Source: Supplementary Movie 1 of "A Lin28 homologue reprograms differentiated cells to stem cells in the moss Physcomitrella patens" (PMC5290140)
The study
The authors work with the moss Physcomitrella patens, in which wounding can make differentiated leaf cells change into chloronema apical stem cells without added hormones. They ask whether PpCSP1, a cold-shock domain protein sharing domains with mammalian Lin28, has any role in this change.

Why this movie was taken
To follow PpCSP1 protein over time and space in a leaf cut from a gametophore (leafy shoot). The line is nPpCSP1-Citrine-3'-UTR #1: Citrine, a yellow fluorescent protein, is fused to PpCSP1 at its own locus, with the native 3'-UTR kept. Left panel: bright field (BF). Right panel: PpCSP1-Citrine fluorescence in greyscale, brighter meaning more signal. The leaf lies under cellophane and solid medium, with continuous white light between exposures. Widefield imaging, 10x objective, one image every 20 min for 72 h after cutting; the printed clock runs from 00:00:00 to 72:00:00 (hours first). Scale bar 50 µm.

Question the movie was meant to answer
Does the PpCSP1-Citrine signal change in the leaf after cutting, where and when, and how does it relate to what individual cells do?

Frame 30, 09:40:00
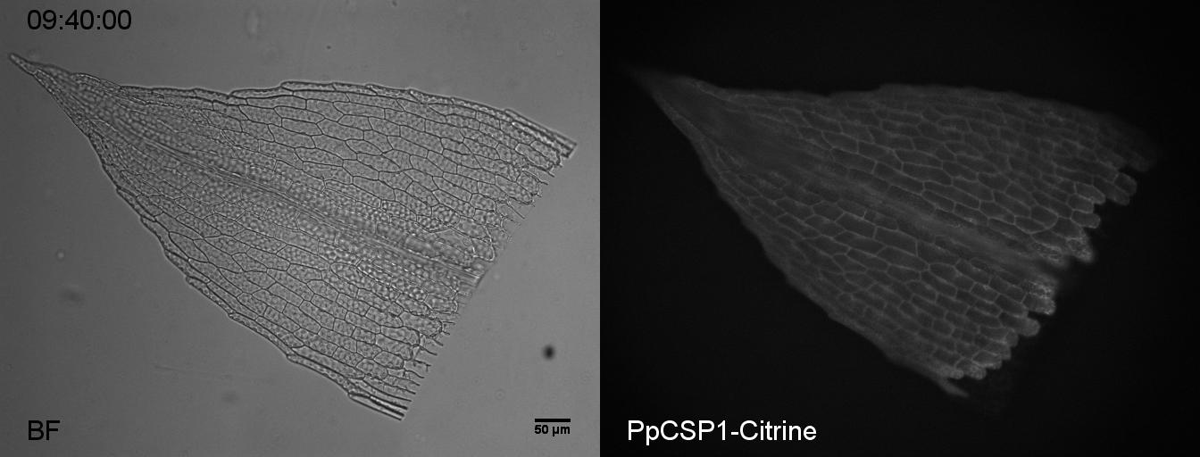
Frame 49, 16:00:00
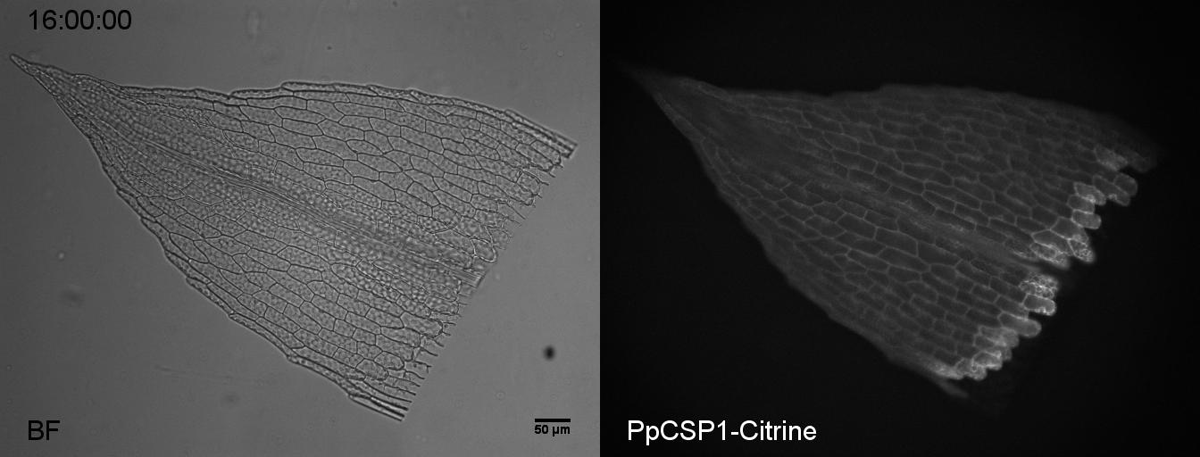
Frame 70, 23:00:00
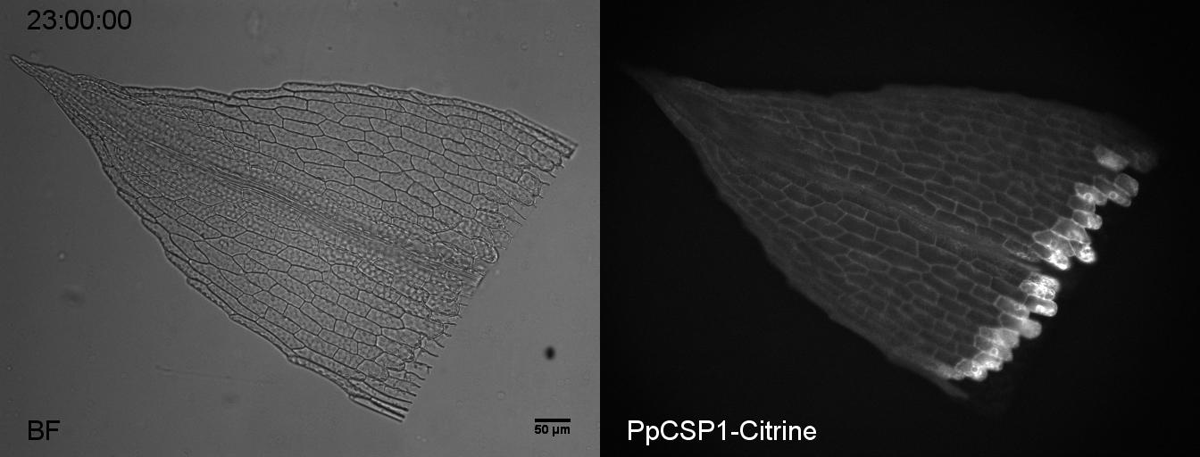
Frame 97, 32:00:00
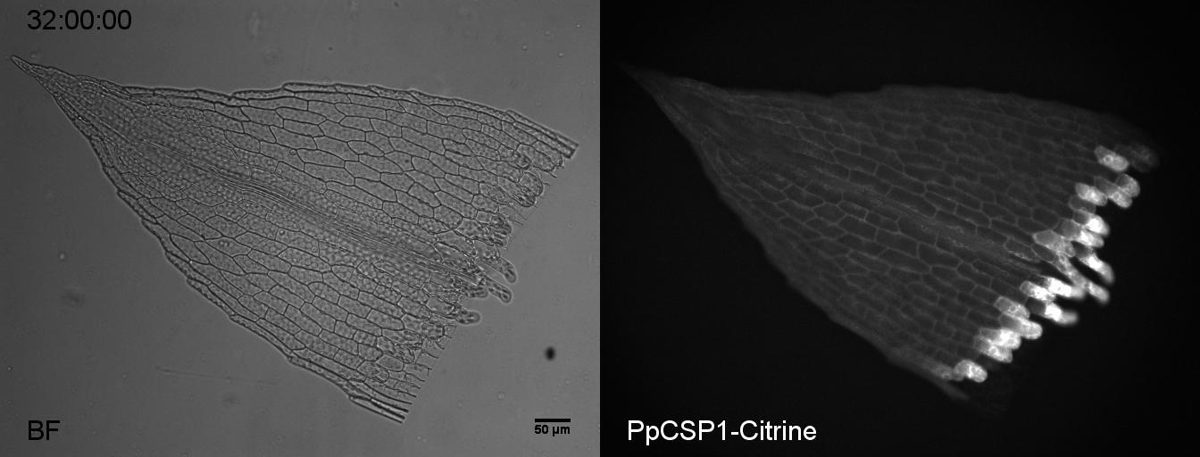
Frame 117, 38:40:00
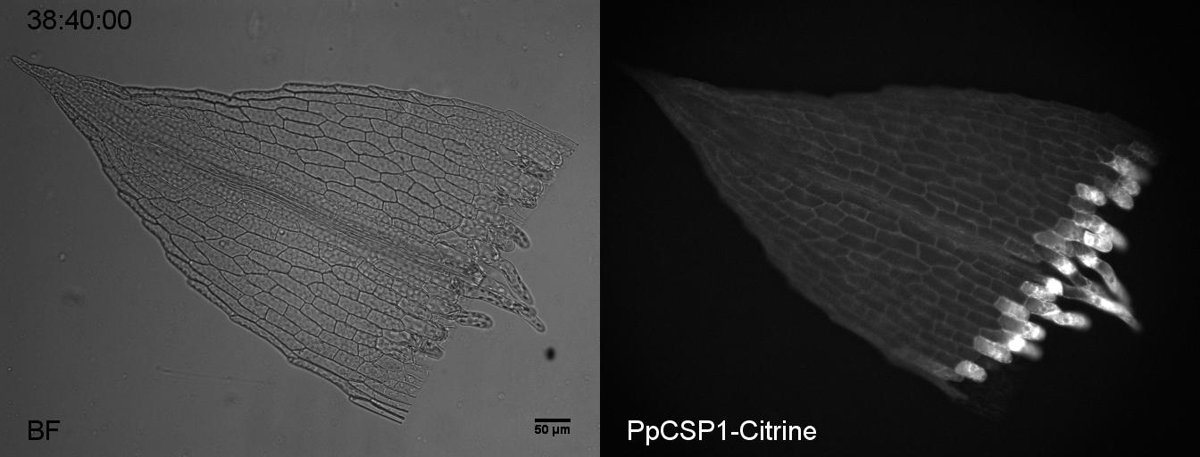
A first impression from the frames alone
Many cells accumulate PpCSP1 strongly, never grow out, and then fade: a possible aborted or partial reprogramming state. Seen: these cells brighten well above the interior, keep their shape to 72 h, and lose signal slowly after about 40 h while neighbours form filaments. Their decline cannot be growth dilution because they do not elongate. Known: reprogramming moss leaf cells can inhibit living neighbours. Inference: PpCSP1 marks competence or wound perception more broadly than fate, and neighbours that convert first may switch the others back. Bleaching, or hidden bases of filaments being counted as non-converters, could explain part of it.

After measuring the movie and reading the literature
Bright cut-edge cells that never sprout later fade
After a moss leaf is cut, many cells at the wound fill with the PpCSP1 protein but only some become stem cells; those that stay put slowly lose the protein again, as the source paper already plots and describes.

What this movie cannot test comes first: it has no marker of division or fate, no ablation and no stable fluorophore, so whether fading cells are aborted stem cells, and what stops them, is inference.

What is seen is sound. When a Physcomitrella leaf is cut, the living cells behind the wound fill with PpCSP1-Citrine; some grow out as filaments, others do not. Five of five measured non-protruding cells rise and then fall, to 27-48% of their smoothed peak at 72 h. Three peak at 28-30 h, one at 22 h and one at 37 h, earlier than the first reader's 40 h. They keep their outlines, so growth does not dilute them. Two other bright spots are probably bases of filaments, as the reader feared, and one bright cell loses its signal within about an hour and seems to die. All three other movies opened contain such cells: seven of seven sampled interior cells in the nosT leaf, one clean cell in Movie 4, and in Movie 2 four of four spots, one of them confirmed flat.

Bleaching is unlikely but not fully excluded. Interior signal drops only about 18%, and luciferase, which needs no excitation, declines before Citrine in the clean Movie 4 cell, as the paper plots in three leaves. But the bright nosT cells that seemed a good control mostly round up and are growing, and the paper's sGFP control stops at 36 h.

The likely account is that wounding switches PpCSP1 on in more cells than complete the change, and in the rest expression is not sustained. Whether neighbours cause this is open. B, E and F turn down before their timed neighbour visibly protrudes; C does so about nine hours after. This is too few cells to choose between neighbour inhibition and a limit within the cell.

The main finding is not new. Fig. 2b plots nine non-protruding edge cells of this leaf, and the text says Citrine in cells that never protrude peaks in 24-36 h and gradually declines with promoter activity. Supplementary Figs 2 and 5 repeat it, though a few nosT cells hardly decline. The paper proposes an unknown factor X. Sato et al. published the reversion idea the same year, with nuclei that swell and shrink and a protonema marker that fades in failing cells, and left open neighbours or autonomy.

So: a true observation, fully reported; a reasonable interpretation already in print for other markers and undecided here.

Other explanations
1. Bleaching or lamp drift as main cause: about 7%, raised. My earlier control was wrong: of the three Movie 5 cells that stay bright, two round up and probably protrude towards the camera, so they are not stationary; the third falls from 211 to 159. Against bleaching: interior loses only about 18%, though this is dim and partly autofluorescent; Movie 4's cell fades comparably although the paper gives 2-h imaging for bioluminescence against 20 min, but illumination is not matched; LUC needs no excitation; EF1a-driven sGFP in non-reprogrammed cells does not fall, but only to 36 h and with ongoing synthesis.
2. Filament bases or hidden outgrowth: likely for D and G (2 of 7 spots); about 5% for the other five, which the paper also scores as non-protruding.
3. Autonomous decay of the wound response: about 45%; fits three of five turning down at 28-30 h and fading of isolated nosT cells; weakened by C (37 h) and F (22 h). The two causes may act together.
4. Death: one cell, not those fading over 40 h with intact outlines.
5. Focus shift: about 5%; bright-field focus changes after about 34 h but interior signal is steady.

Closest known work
Nearest: PMC5290140 (opened; source), same leaf and cells, same rise and fall. Left as new for the observation: nothing beyond timings and one dying cell.
PMC5432521, Sato et al. 2017 (opened in passages): in isolated pairs and triplets, cells that fail show nuclear swelling then shrinkage, and in some pairs a protonema GFP marker that rises then diminishes; proposes reversion by neighbouring stem cells or autonomously. Same as the reader's inference; differs in isolated cells and other markers. Left as new: only seeing PpCSP1 do this in an intact leaf, which the source already plots.
PMC3344888, PMC6511839, PMC12316476: not opened, abstracts only.

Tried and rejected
Growth dilution, drift and repeated frames. D and G as non-protruding cells (probably bases of cells 3 and 4). Bright Movie 5 interior cells as a bleaching control (two of three round up). Inverting Movie 2's colours (step errors), so raw green values were used. Two Movie 4 positions (base; too dim). An earlier statement of leaf-wide synchrony: only three of five turn down at 28-30 h.

